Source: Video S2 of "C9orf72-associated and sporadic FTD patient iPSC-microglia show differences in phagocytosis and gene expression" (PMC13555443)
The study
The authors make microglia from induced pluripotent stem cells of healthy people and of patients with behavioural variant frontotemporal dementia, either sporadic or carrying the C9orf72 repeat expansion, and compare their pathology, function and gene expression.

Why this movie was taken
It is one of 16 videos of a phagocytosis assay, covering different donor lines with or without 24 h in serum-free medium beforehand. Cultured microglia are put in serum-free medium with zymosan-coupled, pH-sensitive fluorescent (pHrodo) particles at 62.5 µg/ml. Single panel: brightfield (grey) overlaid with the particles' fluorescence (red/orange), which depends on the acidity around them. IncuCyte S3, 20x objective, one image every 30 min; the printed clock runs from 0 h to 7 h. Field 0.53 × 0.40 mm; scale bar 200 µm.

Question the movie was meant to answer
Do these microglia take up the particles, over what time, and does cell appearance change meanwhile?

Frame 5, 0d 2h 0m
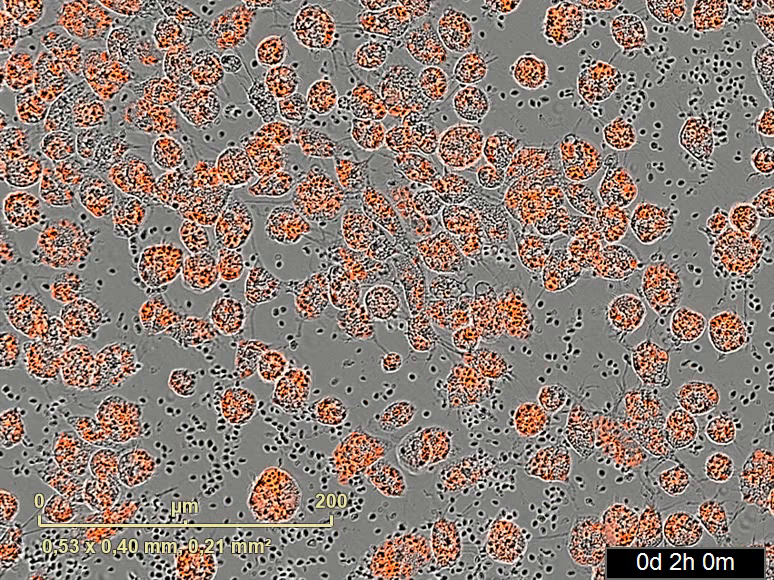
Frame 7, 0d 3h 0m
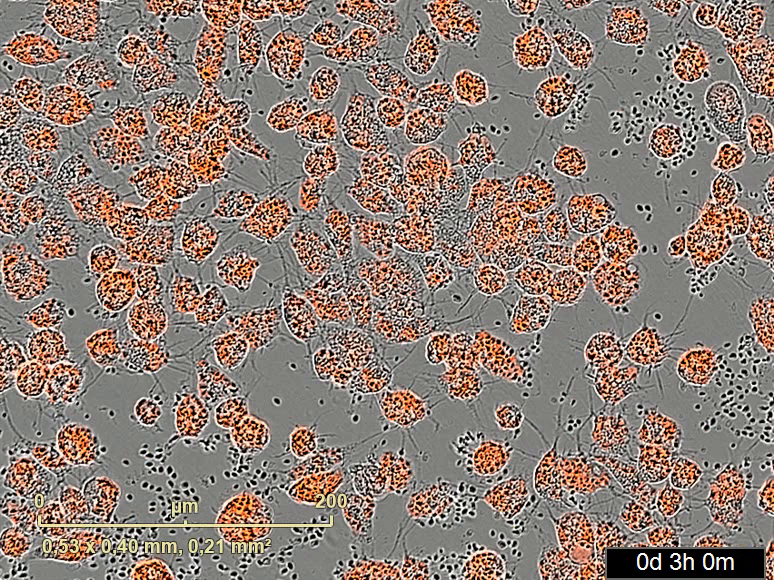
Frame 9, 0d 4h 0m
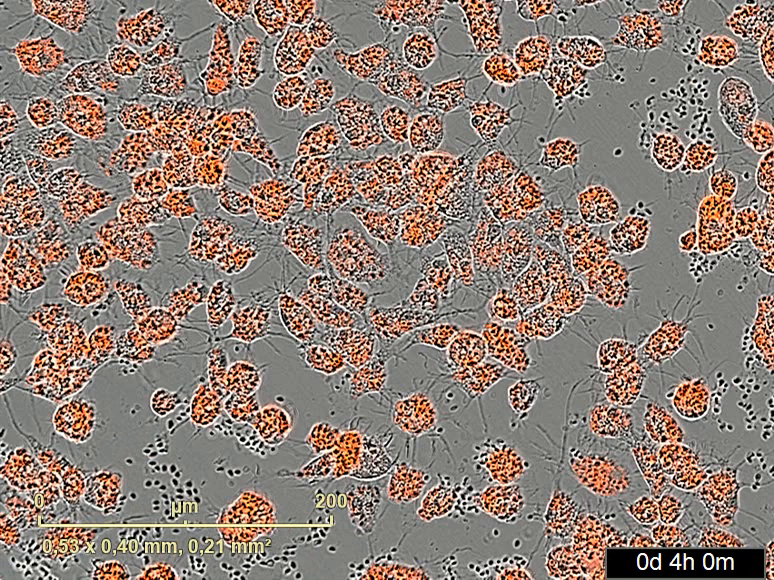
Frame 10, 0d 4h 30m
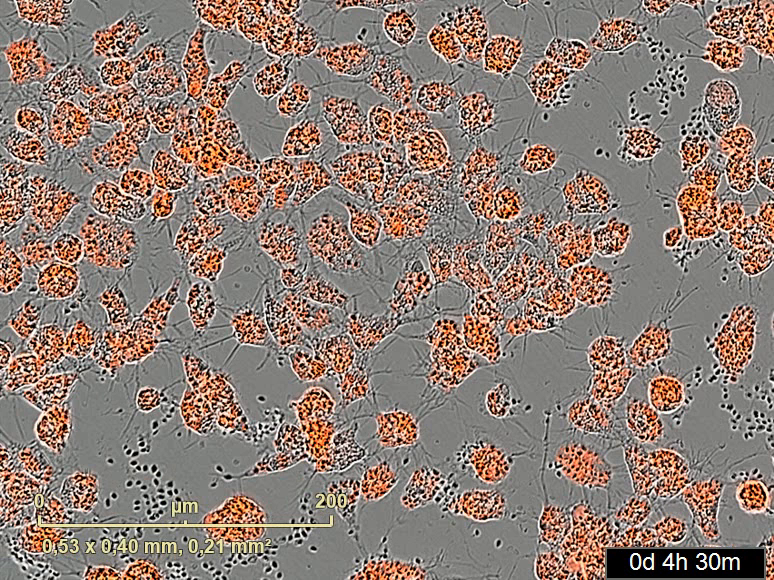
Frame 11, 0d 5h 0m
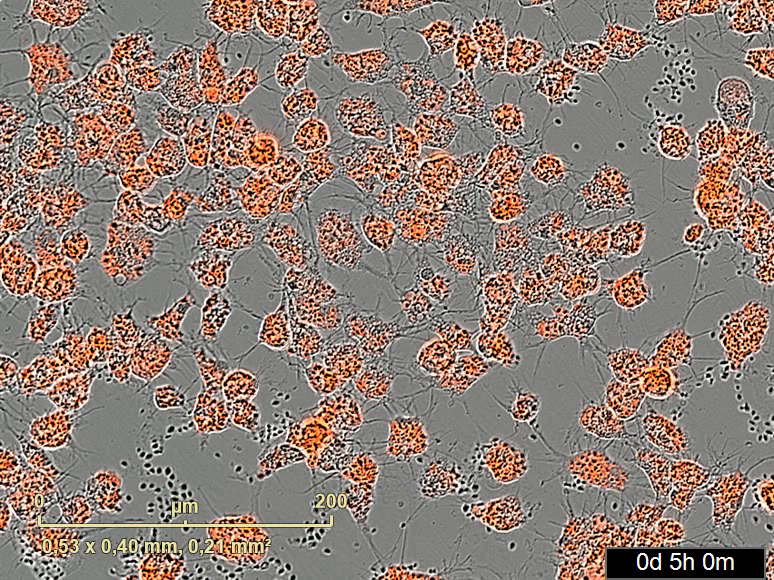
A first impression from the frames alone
Prey keeps disappearing for 5 h after the acidic signal stops rising. Seen: pHrodo signal climbs steeply to about 1.5 h and is nearly flat from 2 h, while free dark particles keep thinning, fastest between 2 and 3 h, and some remain in patches at 7 h. If all of the lost prey were engulfed and acidified as before, signal should keep rising. Known: pHrodo reports acidity, not particle number. Inference: later particles may be bound or held in non-acidified phagosomes, older cargo may dim by digestion as fast as new cargo lights up, acidification capacity may saturate, or the overlay may be clipped. Uptake and acidification may therefore become uncoupled with load, which matters because the assay is used to score donor lines.

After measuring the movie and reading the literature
Fluorescence plateau is probably a display limit
The orange glow in this movie seems to stop rising after two hours while yeast particles keep vanishing, but the paper's own group measurements keep rising to seven hours, so the flat glow probably reflects how the video is displayed rather than a change in the cells.

The decisive test, raw fluorescence against particle counts in this same well, cannot be run: only a compressed overlay is available. A test of the suspected display mechanism was run and did not support it. The conclusion is limited accordingly.

Microglia are offered yeast-wall particles whose dye brightens in acid. The first reader saw the orange level off at about 2 h while free particles kept vanishing, and proposed that uptake and acidification come apart.

The pattern is in this movie's pixels. Orange pixels cover 0.223 of the field at 2 h and 0.222 at 7 h, with a bump to 0.264 at 5 h. Free particles fall from 491 at 0.5 h to 244 at 2 h and 14 at 7 h; a second detector agrees in direction. Both miss clusters, and some patches remain. Across six movies, particles decline after 2 h in 6 of 6, but orange is flat within 20% from 2 h in only 3 of 6, and from 3 h in 5 of 6.

The step from flat orange to flat acidity is not supported. Figure 6 separates area, which bends over after about 2.5-3 h, from integrated intensity, which rises to 7 h in all 6 group curves. Healthy starved cells go from about 13,000 at 2 h to 35,000 at 7 h, read by eye. The displayed rise falls short of that in 6 of 6 movies. These are group means, so a truly flat well is possible but unlikely.

Why the overlay is flat is less certain. Background tint falls as the cells light up in 6 of 6 movies, and at 0.5 h the cells already display 31% of their 2 h red, against a few per cent in the published intensity. Both suggest frame-by-frame rescaling. Against this, background and cell brightness did not fluctuate together across movies (correlations -0.67 to 0.46), peak brightness was near its final level from 0.5 h in only 3 of 6, and it was low at 0 h in all 6. Early haze from medium or unsettled particles, and simple clipping (15-18% of red pixels from 1.5 h), may explain part. I put a display limit of some kind at about 82%, and autoscaling specifically at about 55%.

Plateaus are familiar in this assay: mouse macrophages fed S. aureus level off at 4-5 h (PMC5012892). What remains new is a rough particle count and a caution that these overlays should not be used for signal kinetics. A same-field test with raw intensity and a pH-insensitive reference dye would settle it.

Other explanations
1. True uncoupling of uptake and acidification in this well: about 6%. Needs flat raw signal; group intensity is not flat. Not tested in this well; a mild less-than-proportional form is open.
2. Digestion dims old cargo as new cargo lights: about 5%. Also predicts flat intensity; no test possible here.
3. Fixed display range with clipping and dark-granule masking (a form of the display account): about 25% as main mechanism. For: saturated red, failed gain test. Against: falling tint, unless it is medium or particle haze.
4. Well-to-well difference (this well truly flat, the average not): about 7%. Cannot be excluded without raw data.
5. Particle loss is only displacement or clustering: contributes, cannot be the whole; loss in 6 of 6 fields and patches shrink by eye in this movie.

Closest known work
Nearest: PMC13555443 (opened, the source): same assay; area flattens, intensity keeps rising. New here: only rough free-particle counts and a caution about reading kinetics from the overlays.
PMC5012892 (opened, passages): IncuCyte pHrodo bioparticles in mouse macrophages; S. aureus signal plateaus at 4-5 h and stays constant to 24 h, E. coli is biphasic. Same kind of curve; differs in cell and prey, no count of remaining prey in the passages read.
PMC10121169 (opened, passages): pHrodo zymosan in C9orf72 iPSC microglia at 0.5 mg/ml, 15 min steps, beads per cell; other dose and metric.
PMC10279871 (opened, passages): C9orf72 iPSC microglia with pHrodo synaptoneurosomes, 6 h pilot; other prey.
PMC10456865 (opened, passages): pHrodo with AF405 reference dye plus proteolysis reporter; the control this question needs.
PMC6130048 (opened, passages): pHrodo zymosan by flow cytometry at 2 h; no time course in passages read.

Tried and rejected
Gain test for autoscaling (background-versus-cell co-fluctuation, tile ratios): not supportive. Tint renormalisation: erratic or unusable outside this movie, withdrawn as evidence. My earlier statement that brightest pixels are pinned from 0.5 h in all six movies was too strong: 3 of 6. My earlier statement that the plateau is the same in all five others was too strong: 2 of 5 from 2 h, 4 of 5 from 3 h. LoG detector swallowed clusters. Dark-area measure outside cells fell far less than counts, probably dominated by cell rims. Four literature searches on pHrodo time course or uptake-acidification uncoupling found no match by title or abstract.

